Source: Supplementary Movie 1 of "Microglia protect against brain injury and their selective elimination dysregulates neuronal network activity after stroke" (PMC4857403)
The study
The authors combine a mouse stroke model, in which a filament blocks the middle cerebral artery and can be moved during imaging, with fast in vivo two-photon calcium imaging. They use it to study neuronal activity and the role of microglia after brain injury.

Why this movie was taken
It is part of the basic description of neuronal calcium after ischaemia in mice whose microglia were not depleted. Cortical neurons express the calcium sensor GCaMP6s (green, brighter when intracellular calcium rises), delivered by AAV with a synapsin promoter about two weeks earlier. The adult mouse is under isoflurane and is imaged through a cranial window over the S1 cortex. The protocol is 60 min of artery occlusion, then 4–5 h of reperfusion; the exact time of this clip is not given in the caption. Single panel, resonant scanning at 31.25 frames/s. The printed clock runs from 00:00 to 01:00, read as min:s because the frame count fits about one minute. No scale bar is visible in the frames supplied; the methods give 512 × 512 pixels at 1 µm per pixel.

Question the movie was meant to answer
Does the neuronal calcium signal change during this recording after cerebral ischaemia, and if so, where and how quickly?

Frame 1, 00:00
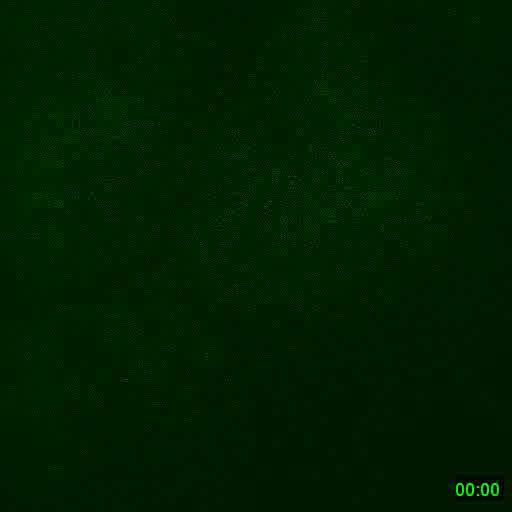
The neurons of this patch of somatosensory cortex are in a low-calcium state as the recording opens: GCaMP6s gives only a faint, diffuse haze, and no soma or dendrite stands out as active even after brightening. The haze is stronger in two broad patches and falls away toward one corner, which probably reflects uneven viral expression, depth or overlying vessels rather than activity; compression hides single cells.

Healthy neurons hold free cytosolic calcium near 100 nM by pumping it out and into the endoplasmic reticulum, while ATP-driven sodium pumps keep the membrane polarised. Spikes open voltage-gated channels and glutamate opens NMDA receptors, so calcium rises briefly and GCaMP6s brightens, then fades over a second or so. Isoflurane damps this firing. Microglia, unlabelled but present here, contact neurons and sense ATP and potassium they release.

Occluding the middle cerebral artery cuts the energy supply for those pumps. In other stroke studies, failing gradients can trigger a spreading depolarisation, which moves at a few millimetres per minute and floods neurons with calcium. At that speed it would cross this roughly half-millimetre field in about 5–15 s, so one minute can test for it. This single frame cannot separate healthy quiet from suppressed or injured neurons.

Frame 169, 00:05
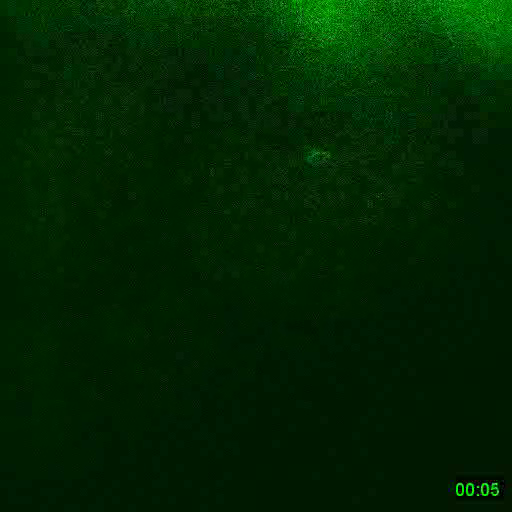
Neurons along one edge of the field are suddenly loading with calcium, after about four seconds in which the tissue stayed at its low baseline. GCaMP6s rises faintly at that edge by about 4 s, then within roughly a second becomes an intense, continuous band tens of micrometres deep. Its diffuse texture suggests that dendrites and axons of the neuropil are filling together, not just scattered cell bodies. About 100 µm ahead of the band, one soma-sized spot lights up alone, probably a neuron firing early, while the rest of the patch stays quiet.

This abrupt, one-sided onset fits the edge of a spreading depolarisation: released potassium and glutamate would depolarise the next neurons, opening NMDA receptors and voltage-gated calcium channels. A local seizure-like burst could look similar so far. A focus shift is less likely because the haze elsewhere holds its pattern. Steady advance into the quiet tissue would favour a wave.

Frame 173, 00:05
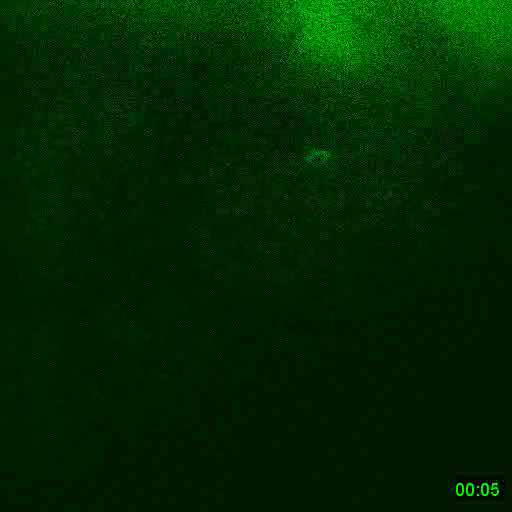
Calcium loading is recruiting more neurons at the affected edge, and its front is already moving steadily into the quiet cortex. In little more than a tenth of a second GCaMP6s brightens in the tissue already loaded, the dense part of the band deepens by roughly 15–20 µm, and a weaker rise spreads sideways along the same edge. Such continuous, neighbour-to-neighbour recruitment modestly favours a spreading depolarisation. The distance and time are too small for a reliable speed, but they point to something like 7–9 mm/min, near the upper end of the 2–9 mm/min reported for such waves in human cortex (PMC5602748).

The band has two stronger zones with a dimmer gap, perhaps from a vessel or uneven expression rather than two separate origins. The lone neuron ahead stays lit, its darker centre suggesting calcium sensor in the cytoplasm around a nucleus. Because GCaMP6s decays slowly, one burst of spikes could explain this without sustained calcium overload. Its neighbours and the far half of the patch remain at baseline, so the tissue between it and the front has not yet been fully recruited.

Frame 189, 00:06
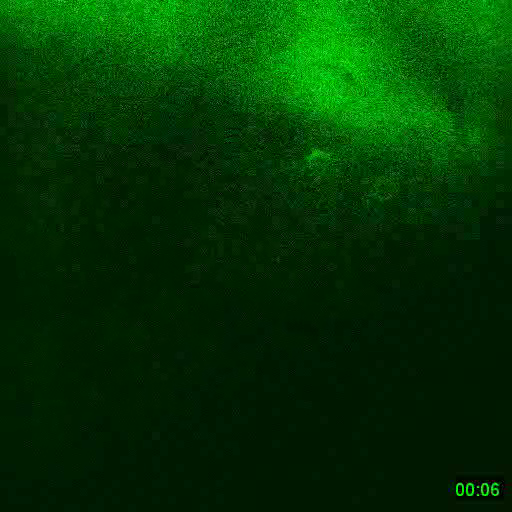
Calcium loading is now spreading through the neuropil as a coherent front, with neurons ahead of it joining before it arrives. In roughly half a second the GCaMP6s front advances by about 70–80 µm on the strongly loaded side and extends obliquely toward the other, where weaker loading grows along the edge. That is roughly 140–160 µm/s, or 8–10 mm/min, at the fast end for spreading depolarisation, although a short interval and a gradual rise make it approximate.

The early-lit neuron stays bright with the front now only about 30–40 µm away, and a second, ring-shaped soma faintly appears farther along, also ahead. Potassium and glutamate diffusing forward probably bring these cells to threshold first; synaptic drive could do the same, so a seizure-like spread remains possible. A small dark spot inside the loaded tissue may be a nucleus or vessel. The far half remains unrecruited.

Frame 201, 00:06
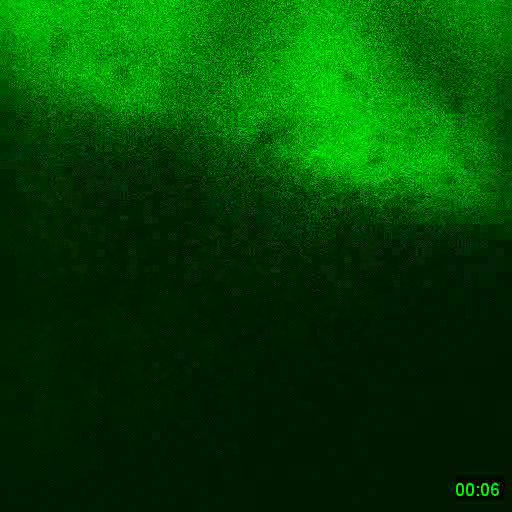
Calcium loading has now recruited neurons across nearly the full width of this patch, so two uneven lobes are becoming one ragged front. In roughly 0.4 s both the strongly loaded side and the previously weaker side advance about 50–60 µm. The apparent speed stays at about 8–9 mm/min, fast for a spreading depolarisation but within the reported range, although neuropil rising gradually through a brightness threshold can distort it.

The front reaches the early-lit neuron, then the ring-shaped soma, and both merge into the surrounding glow, consistent with their having been the first cells to reach threshold. Several small, round dark spots now appear within the loaded neuropil, probably nuclei excluding GCaMP6s, unlabelled cells or small vessels. Near the original edge, the signal may be slightly weaker than at the advancing crest, but recovery is not established. The far half remains at baseline. Orderly recruitment favours a spreading wave, yet the calcium signal alone keeps seizure-like synaptic spread possible.

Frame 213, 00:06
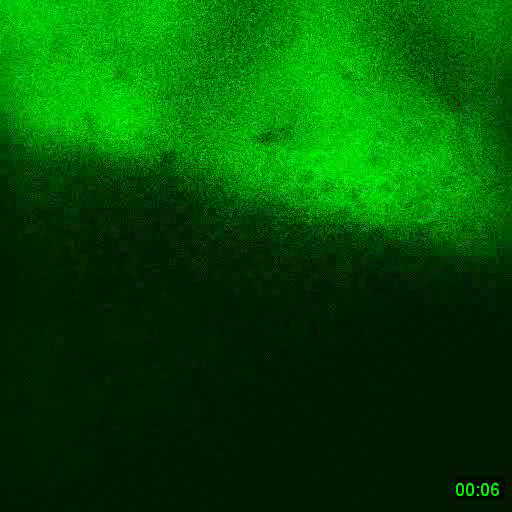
Neurons along the whole front keep handing calcium loading forward, and the gap between the two lobes is filling in, so the patch now behaves as one oblique wavefront. In about 0.4 s, without jumping, the GCaMP6s front advances roughly 40–55 µm, a little farther on the side recruited later than on the leading side. That gives about 6–8 mm/min, slightly slower than just before but still fast for a spreading depolarisation.

The strongest signal moves with the front, while the neuropil behind stays loaded. This suggests that neurons peak soon after being recruited and that calcium entry then outlasts clearance, although slow GCaMP6s decay also contributes; the recovery hinted at earlier is not confirmed. A broad dim strip behind the front probably reflects a vessel or weak expression.

Small dark spots appear as surrounding neuropil fills, and an elongated one about 20–30 µm long persists, probably a vessel or unlabelled cell. No isolated neuron fires clearly ahead now, which favours local recruitment by potassium and glutamate without excluding synaptic spread.

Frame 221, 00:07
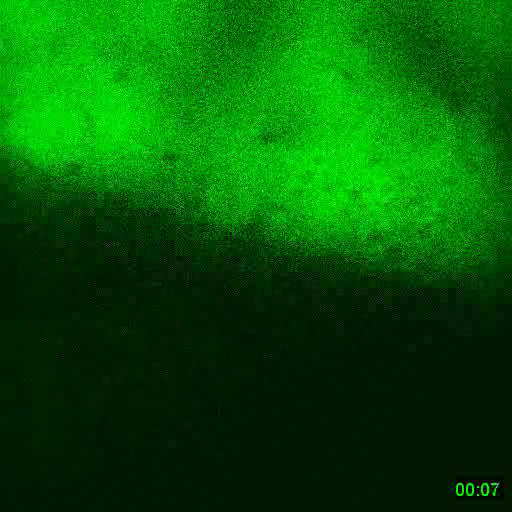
Neurons across the patch keep passing calcium loading forward as one oblique front, and recruitment shows no sign of slowing. In about a quarter of a second, in even steps, the GCaMP6s edge advances roughly 30–40 µm on both sides and keeps its tilt. That gives about 7–8 mm/min, so the speed now looks steady, as expected if each strip of neuropil triggers the next.

Neurons just behind the edge are still filling: measured against its own maximum, each site peaks close to a second after its half-rise, so the peak trails the front by roughly 110–120 µm. GCaMP6s itself takes a few tenths of a second to rise, so real calcium entry may be steeper. The side that loaded later intensifies most, while neuropil farther back dims slightly in places; this may be the start of decline, but is too small to call recovery.

A dark spot at the earlier edge stays in place as loaded neuropil surrounds it, which supports a fixed nucleus, unlabelled cell or vessel. Neurons ahead remain at baseline.

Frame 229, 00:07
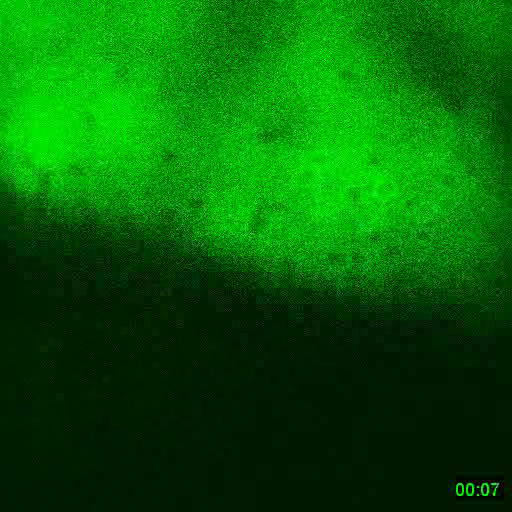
Neurons along the oblique front are still recruiting the next strip of cortex. In about a quarter of a second the GCaMP6s edge advances another 30 µm or so with its tilt preserved, so the speed holds near 7–8 mm/min. On its leading side, the front has now passed the middle of the patch, while neurons farther ahead remain at baseline.

The most intense neuropil barely moves with the edge this time, because some fixed patches probably contain more sensor and look brighter for the same calcium load. Relative to each site's own maximum, the peak still follows the front by roughly 100 µm or a little more, so neurons keep loading for most of a second after recruitment. Tissue behind remains loaded, without clear recovery.

As neuropil fills around it, an elongated dark profile that had notched the edge becomes enclosed, probably a small vessel or unlabelled cell. Rounder gaps about 10 µm wide also emerge, matching nuclei or unlabelled cells. The front closes around these gaps without obvious delay, consistent with diffusing potassium and glutamate, though synaptic spread could do likewise.

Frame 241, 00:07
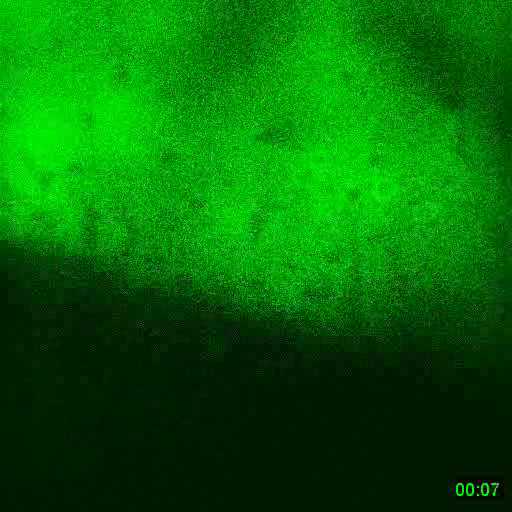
Neurons along the front keep pulling the next strip of cortex into calcium overload. In about 0.4 s the GCaMP6s edge advances about 40–50 µm and stays oblique, at roughly 7 mm/min, so propagation is essentially unchanged. Tissue farther ahead remains at baseline, but one soma-sized spot lights up just beyond the visible edge, some 50 µm ahead of the half-risen front. It is probably another neuron brought to threshold a few tenths of a second before the neuropil around it.

The most intense neuropil on the trailing side stays almost where it was, although its lower margin fills in behind the front. This supports a locally sensor-rich patch there, while the local calcium peak elsewhere still follows the edge. Some neuropil well behind the front dims slightly, perhaps as clearance begins or GCaMP6s loses its early peak, but it remains heavily loaded.

A small dark notch becomes enclosed and an elongated dark profile emerges nearby, probably a nucleus or unlabelled cell and a small vessel. The front passes both without stalling, as expected if recruitment spreads through the surrounding tissue.

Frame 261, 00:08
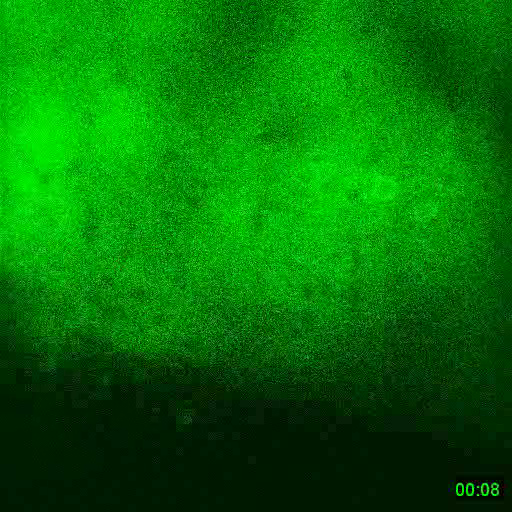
Neurons along the whole front are still recruiting their neighbours, slightly faster on the trailing side, so the oblique wavefront is levelling out a little. In roughly 0.6 s the GCaMP6s front advances about 80 µm on the trailing side and 65–70 µm on the leading side, or about 7–8 versus 6–7 mm/min once each site is judged against its own maximum. The leading side looks slower still to the eye because its signal fades gradually into dark tissue, where expression is probably weaker. A dim wedge at the trailing margin fills late, perhaps beneath a vessel.

One soma-sized spot lights up clearly about 50–60 µm ahead of the front, and one or two fainter ones appear closer to its trailing part. They are probably neurons brought to threshold early by potassium, glutamate or synaptic drive, as happened to the soma just before.

Behind the leading side, a few ring-shaped somata stand out as nearby neuropil dims slightly. The brightest sits where a ring-shaped soma had lit up ahead of the front at about 00:06. Cell bodies may hold their calcium load longer than fine processes. The tissue remains heavily loaded, without recovery.

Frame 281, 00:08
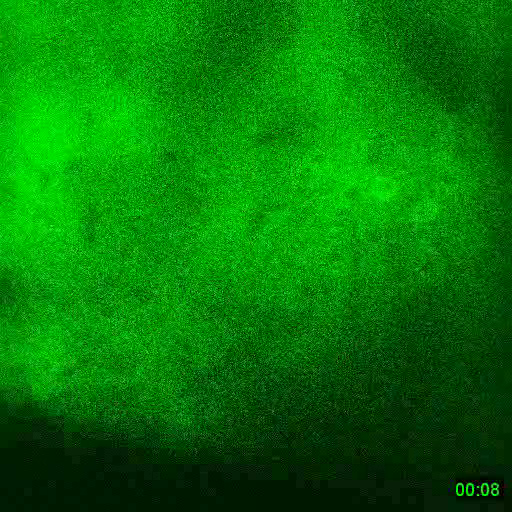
Neurons in nearly all of this patch have now taken up calcium, leaving only a strip about 30–100 µm deep at baseline, while tissue recruited earlier starts to lose signal. In roughly 0.6 s the GCaMP6s edge advances about 60–90 µm, or around 7 mm/min, and about as far in the second half of that time as in the first. Propagation therefore stays nearly steady, only a little slower than when the wave entered.

The front reaches and absorbs the soma that fired ahead of it, the same order as with the earlier ones. This fits cells close to threshold joining a wave that recruits everyone. The late-filling wedge also loads, leaving a small dim notch, probably a vessel.

Neuropil in the middle and on the leading side dims over a broad area, so two ring-shaped somata stand out more clearly. Calcium influx there has probably passed its peak, with fine processes clearing faster than somata. Signal stays far above baseline, so this is early decline, not recovery.

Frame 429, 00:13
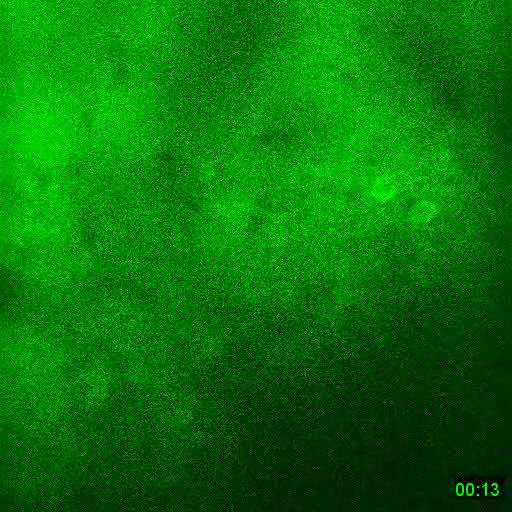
Calcium loading has now recruited essentially the whole patch, and the neurons have settled into a prolonged loaded state. The GCaMP6s front crosses most of the remaining strip in just under a second, still at about 7 mm/min. One corner brightens only slightly, probably because sensor is sparse there, as its faint opening haze suggested.

Over the next four seconds no new front appears. Neuropil falls modestly from its initial peak, mostly within two or three seconds of it, then almost levels off far above baseline; the corner recruited first even gains a little. A single spike burst would probably have faded more, so influx must be continuing or clearance failing, as expected if neurons remain depolarised and their ATP-driven pumps cannot keep up. This favours spreading depolarisation, although sustained seizure-like firing or slow decay from sensor saturation remains possible.

Two somata stay bright, one with a dimmer centre, probably its nucleus, and fainter cell bodies emerge as neuropil dims. This suggests that somata retain calcium longer, but does not show which cells are injured.

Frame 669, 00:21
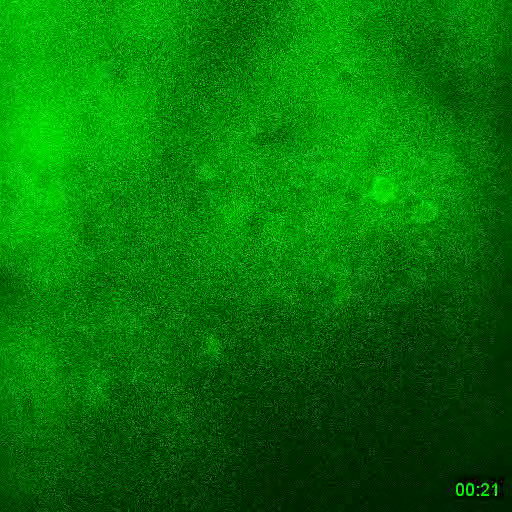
The neurons are holding their calcium load rather than recovering. Over about eight seconds no new front crosses the patch, and the neuropil stays level far above its opening baseline, within about two per cent through the middle, while the bright edge zone gains slightly. Most of this tissue was recruited 13–15 s ago, so slow GCaMP6s decay after a brief burst is now a poor explanation. Influx probably continues through depolarised membranes while ATP-driven pumps lag. This strengthens the case for spreading depolarisation, although calcium alone cannot exclude sustained seizure-like firing.

Individual neurons diverge within this plateau. The brightest soma keeps its load and shows a ring around a slightly dimmer centre, and its neighbour changes little. A small cell body in the dimmer half brightens by roughly a tenth while the neuropil around it stays flat, so it stands out more. It lies where a soma lit up just ahead of the front at about 00:07. The cells may differ in calcium entry, clearance or sensor content, but slight tissue movement could also shift them through focus. No soma shows a lasting nuclear fill or loss of outline that would suggest death.

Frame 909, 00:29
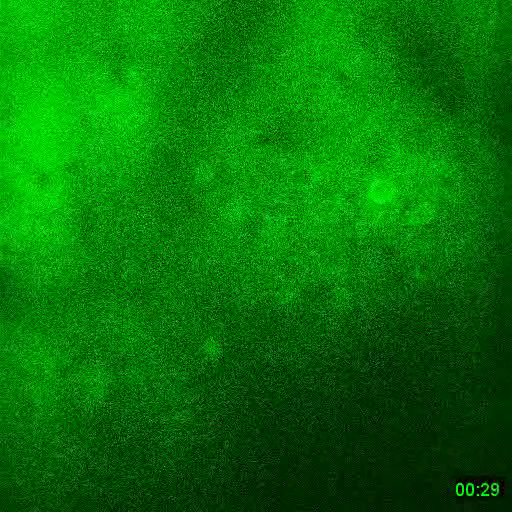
The neurons remain in their calcium plateau, now more than 20 s after the front recruited most of them, and there is no second wave. GCaMP6s strengthens slightly in the bright edge zone and is flat across the middle and the dimmer half. The exception is the corner the wave entered first, where signal begins to fall over the last few seconds, by about 7 per cent. Net clearance may be starting there, as expected if the tissue depolarised longest is the first to recover. The dim strip crossing that corner could be a vessel, so more blood overlying it could also contribute. Elsewhere, continued influx against slow pumping still explains the plateau best; its length so far does not require energy-starved pumps.

The tissue itself is probably shifting a little. The brightest soma loses some contrast between its ring and centre, its neighbour's outline blends into the neuropil, and a small dark profile in the edge zone, perhaps a nucleus or vessel, becomes clearer. Sensor entering the nucleus can mark an injured neuron, but several structures changing together fits a slight movement better. Neuronal death therefore cannot be inferred here.

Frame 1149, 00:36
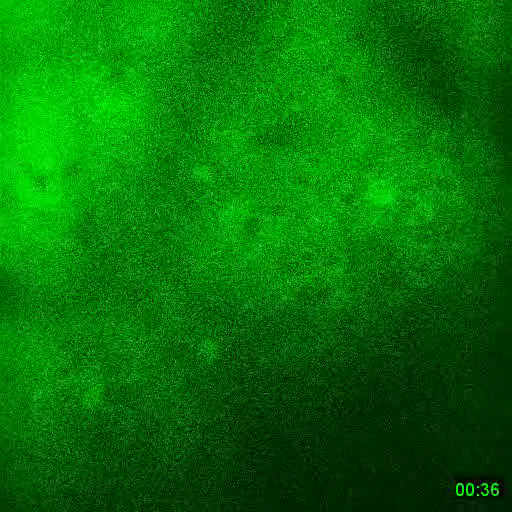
Most neurons stay in the calcium plateau, now about 30 s after the front recruited them, with no second wave. GCaMP6s holds its level in the bright edge zone and across most of the neuropil, so entry and removal of calcium seem nearly balanced at a high level. That probably means membranes remain depolarised while pumps work against a large sodium and calcium load. Duration alone cannot tell whether these pumps are short of ATP or merely slow to catch up.

The corner recruited first keeps declining and has now lost about a fifth of its gain, on both sides of the dim strip, so a change in that strip alone is unlikely to explain it. Net clearance there is the likelier reading.

The brightest soma and its neighbour dim by roughly a tenth, about in step with the neuropil around them, hinting at slow clearance in this part of the patch. The bright soma's ring around a dimmer centre reappears within this interval and then blurs again, so its lost contrast at 00:29 was reversible, more likely small movement or image noise than progressive sensor entry into the nucleus. Neuronal death is still not shown.

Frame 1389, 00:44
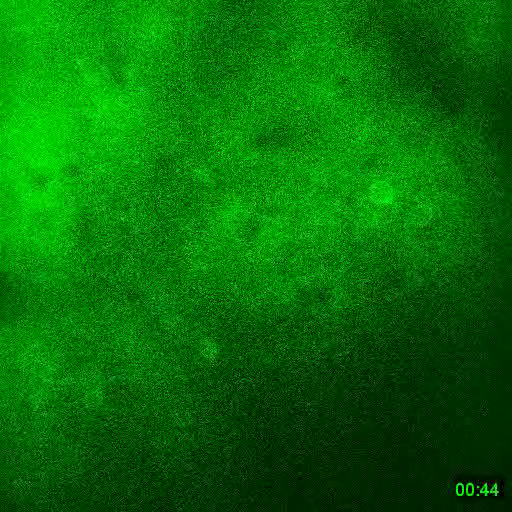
Most neurons remain in the calcium plateau, about 37 s after the front recruited most of them, with neither a second wave nor a return to baseline. GCaMP6s stays high in the bright edge zone and dims by only a few per cent across most of the rest, so calcium entry still nearly matches removal. The corner recruited first continues its slow decline and has now lost almost a third of its gain, with neighbouring tissue on that side starting to follow. In rats with endothelin-1 ischaemia, spreading depolarisations had median durations of roughly 0.6–1 min (PMC8504421), so a plateau this long is ordinary and does not yet show that the pumps are short of energy.

Single cells still differ. The soma in the dimmer half keeps its load, and a small soma near the middle only flickers. The brightest soma again shows a ring around a dimmer centre. That centre is only slightly dimmer than the rim, so the cell cannot be said to exclude sensor from its nucleus, but it shows no progressive filling either.

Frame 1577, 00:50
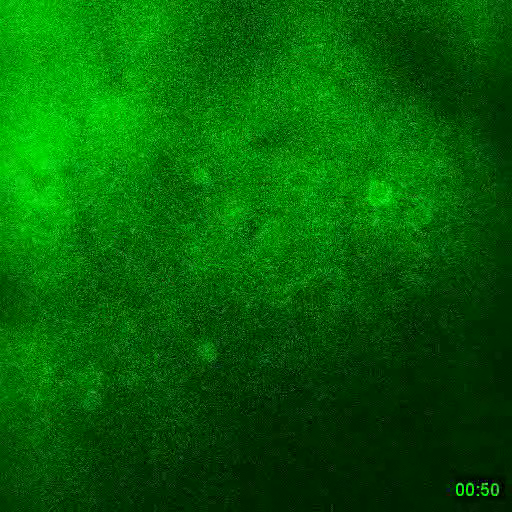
The neuropil is coming down from its calcium plateau, about 43 s after the front recruited most of the patch, while several cell bodies hold their load. From about 00:46 GCaMP6s starts to fall faster across the middle and the dimmer half almost together, losing roughly a fifth of its gain, and falls only slightly in the bright edge zone. No clearing front follows the path of the wave. The corner recruited first, already declining, drops faster too. Signal remains well above the opening baseline.

Two small somata near the middle, one in the dimmer half and a faint one beyond it now stand out, and the brightest soma stays bright. Uniform bleaching would not spare them, though a slight focus shift could sharpen them. More likely, calcium removal is starting to exceed entry in fine processes, whose large surface for their volume clears calcium faster. If so, some pumping capacity remains, but repolarisation is not shown.

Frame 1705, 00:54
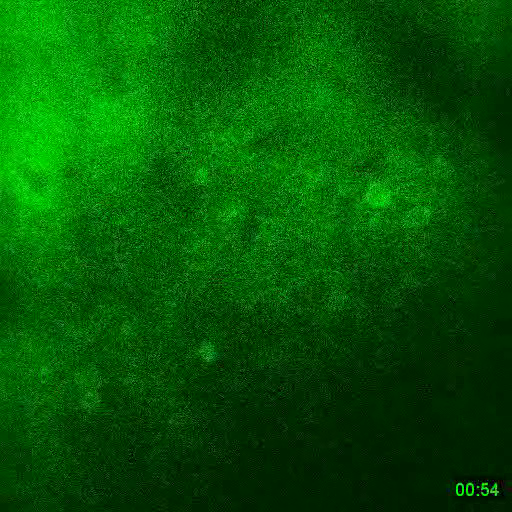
The neuropil keeps coming down from its calcium plateau, about 47 s after the front recruited most of the patch, which supports the net clearance suggested at 00:50. Over some four seconds GCaMP6s across the patch falls from roughly four fifths to two thirds of its plateau gain, steadily and without a clearing front, while the bright edge zone loses little. The corner recruited first is lowest of all. Pumps and exchangers are now clearly outpacing residual calcium entry, although signal remains well above its opening baseline and repolarisation is still not shown.

The cell bodies fall more slowly than the processes around them: the brightest soma, its ring-shaped neighbour, the small somata near the middle and the one in the dimmer half all persist. A smaller surface for their volume could slow somatic clearance, though loss of neuropil haze also improves their contrast. The brightest soma's ring blurs again, as it has done reversibly before, so this is not evidence of nuclear sensor entry or death.

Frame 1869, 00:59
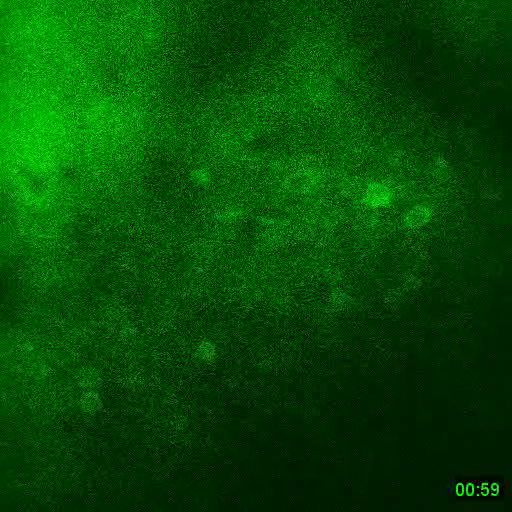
Net calcium clearance is continuing in the neuropil about 52 s after recruitment and is now plain even in the bright edge zone. Over some five seconds GCaMP6s across the patch falls from about two thirds to just over half of its plateau gain. The bright edge zone still keeps most of its gain, while the corner the wave entered first keeps less than a third. Clearance therefore led where recruitment led, but it does not retrace the wave: the bright zone, recruited only one to two seconds after that corner, is the slowest, and the rest fell almost together. Local pumping, blood supply or sensor content probably set the timing as well as order of recruitment.

The cell bodies lag behind. The brightest soma persists, its neighbour is a clear ring around a dimmer centre, and two adjacent somata in the dimmer half emerge as haze fades. Slower somatic clearance remains likely, with a slight focus shift possible.

The tissue is still above its opening baseline: a front crossed in about 5 s, calcium stayed high for roughly 40 s and has since fallen by almost half. This best fits spreading depolarisation, but neither full recovery nor neuronal death is shown.

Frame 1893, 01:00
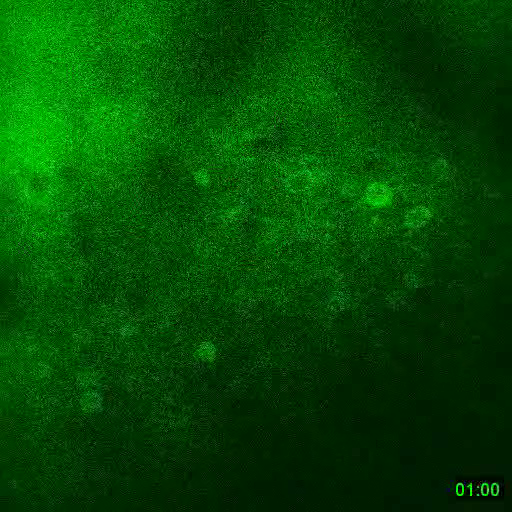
The neurons stay partly calcium-loaded, and less than a second is too short to show much further clearance: neuropil GCaMP6s is nearly level, the early-recruited edge zone stays bright, and no second wave appears.

One or two ring-shaped somata between the middle of the patch and the brightest soma sharpen within a few tenths of a second, and the brightest soma's ring around its dimmer centre returns. The surrounding haze does not fall in step, so a small tissue movement, perhaps from breathing or pulse, probably brings these cells into focus. Some somatic persistence I attributed to slower clearance may therefore also reflect focus. The dimmer centres are probably nuclei, but in the brightest soma the centre is only slightly dimmer than the rim and some small somata look evenly filled, so nuclear exclusion of the sensor cannot be judged here. Injured neurons can let GCaMP6s into the nucleus (PMC11232372), yet no cell is seen filling during this recording. Whether calcium returns to baseline lies beyond it.

